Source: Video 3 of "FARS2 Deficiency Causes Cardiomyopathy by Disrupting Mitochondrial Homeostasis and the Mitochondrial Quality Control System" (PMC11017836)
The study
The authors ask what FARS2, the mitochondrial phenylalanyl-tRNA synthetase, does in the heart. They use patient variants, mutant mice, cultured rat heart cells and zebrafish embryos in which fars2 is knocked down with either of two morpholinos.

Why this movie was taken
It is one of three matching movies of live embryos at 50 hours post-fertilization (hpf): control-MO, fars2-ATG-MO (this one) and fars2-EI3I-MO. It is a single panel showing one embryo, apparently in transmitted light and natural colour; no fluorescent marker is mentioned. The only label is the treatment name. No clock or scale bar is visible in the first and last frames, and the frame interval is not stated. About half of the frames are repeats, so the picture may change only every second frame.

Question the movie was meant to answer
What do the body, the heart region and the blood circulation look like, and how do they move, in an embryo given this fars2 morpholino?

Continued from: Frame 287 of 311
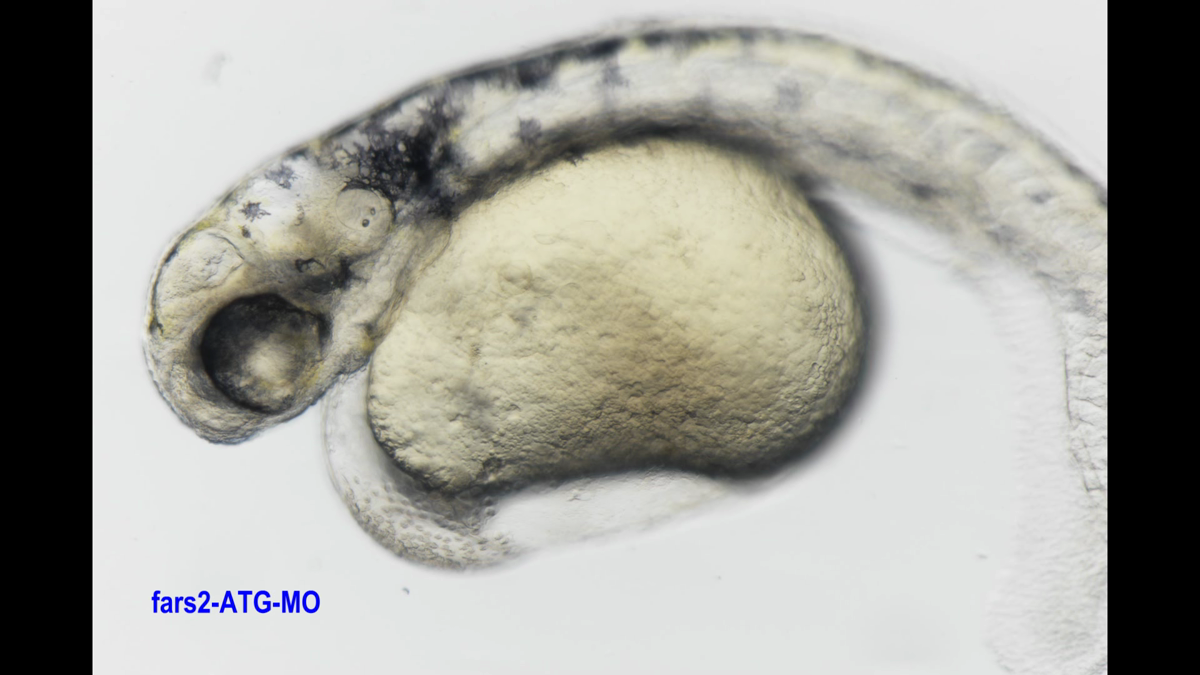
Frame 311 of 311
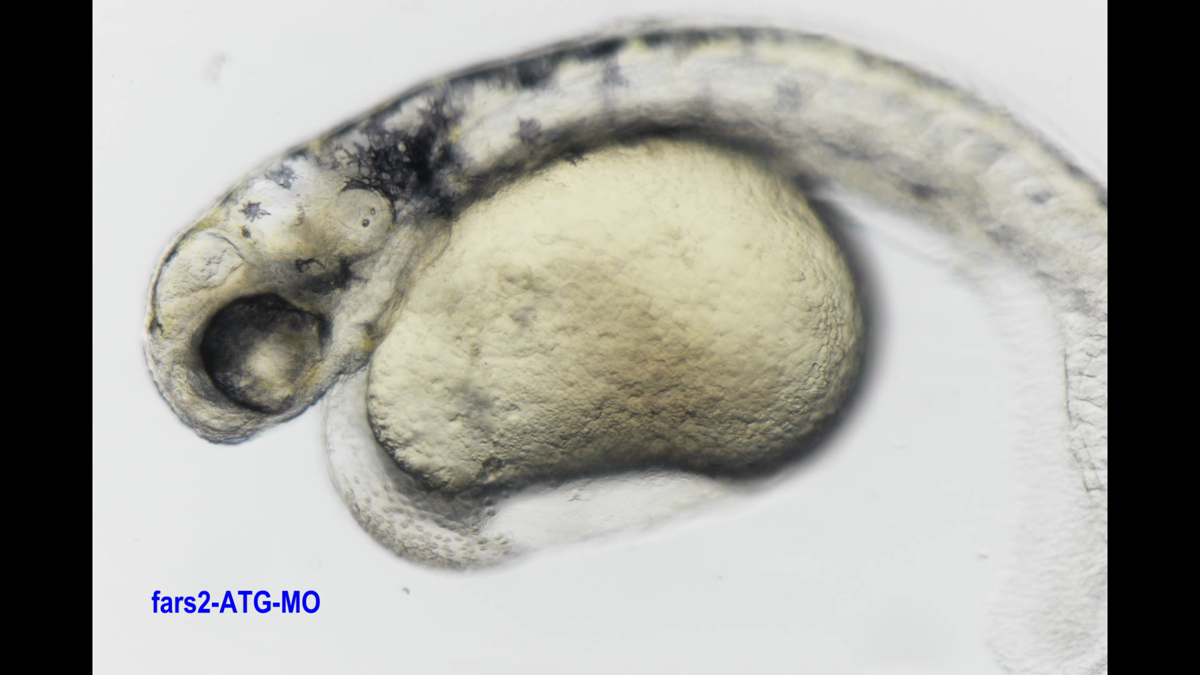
The embryo ends the movie as it began: oedematous, with a bent trunk, a weak but regular heartbeat and almost no blood transport. In this last stretch the upper sac changes once more from clear to shaded and back, again opposed by the outer sac, which is about one further beat. The lowest of the rounded cells on the front of the yolk slip slightly farther down, and the others hardly move. The grey patches on the yolk and the small bodies in the sac stay in place, so they are not blood being carried toward the heart.

The movie therefore supports a severe body and pericardial defect with a beating heart that drives little more than a creep of cells in the venous return. It argues against arrest, but it does not measure how strongly the muscle contracts. Failed mitochondrial translation starving heart muscle of ATP remains a plausible cause that these frames cannot test.

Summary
In a zebrafish embryo at 50 hpf, the heart normally drives blood through the arch arteries and aorta, and blood returns over the yolk. FARS2 supports mitochondrial translation and so the ATP supply for contraction. Throughout frames 1–311 this embryo has a bent trunk, a rounded yolk, and fluid around the heart and under the yolk.

The heart beats throughout. Inside the sac, just below the head, a grey band, paired narrow lines and clear fluid replace one another about every 19 frames, for roughly sixteen cycles, while the neighbouring head and eye stay steady. The change is about four times the compression flicker. It fits a thin, stretched heart, although chambers are not resolved.

Blood is not quite still. A few rounded cells, probably blood cells, creep down the front of the yolk and along its lower edge toward the sac, mostly by no more than about half a cell width per beat. The spaced bodies low in the sac stay fixed.

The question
The movie answers much of it. Body form is clear in every frame: the ventral bend, the pericardial and yolk oedema, and a body that does not twitch. The heart region moves rhythmically, so arrest is excluded as far as motion can show. Circulation is nearly stalled: only the creep over the yolk is visible, whereas the control embryo shows cells changing place rapidly over the yolk and in head and trunk vessels, and a pool of haemoglobin-tinted blood at the heart's inflow.

The heart picture changes only about three times per cycle, so a faster true beat could look like this, and without a frame interval I give no absolute rate. The control, sampled alike, cycles about every 14 frames; if neither is distorted by sampling, this heart is about a quarter slower. The second morpholino gives the same bent, round-yolked form, but I find no clear beat in its denser sac. Contraction strength cannot be measured, and proving that fars2 loss is the cause requires rescue.

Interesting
1. The upper sac and the outer and lower sac change half a cycle apart. Two ends of a stretched heart emptying in turn, or one tube swinging, could explain this. At half a cycle the order is unreadable, so I cannot say that contraction travels from the venous to the arterial end. Fast imaging of myl7:GFP hearts or calcium would test it.

2. The heart beats, yet returning cells only creep. A faint pulse at the beat rhythm also runs along the line of the trunk vessels above the yolk, absent from trunk muscle, so some pressure or tissue movement probably reaches the aorta without visible cells. Weak contraction, leaky valves, poor filling, malformed vessels or too few blood cells could explain this; fars2 morphants in earlier work had fewer trunk vessels [PMC8440837]. Labelled red cells (gata1:dsRed), injected tracer and ejection measurements would separate these causes.

3. Fixed, spaced bodies crowd the lower sac wall. They are probably wall or skin cells; my guess that some are ionocytes is speculative. Ionocytes are rich in mitochondria, so their failure could add to oedema independently of the heart. Na⁺/K⁺-ATPase staining, MitoTracker and heart-only fars2 rescue would test this.

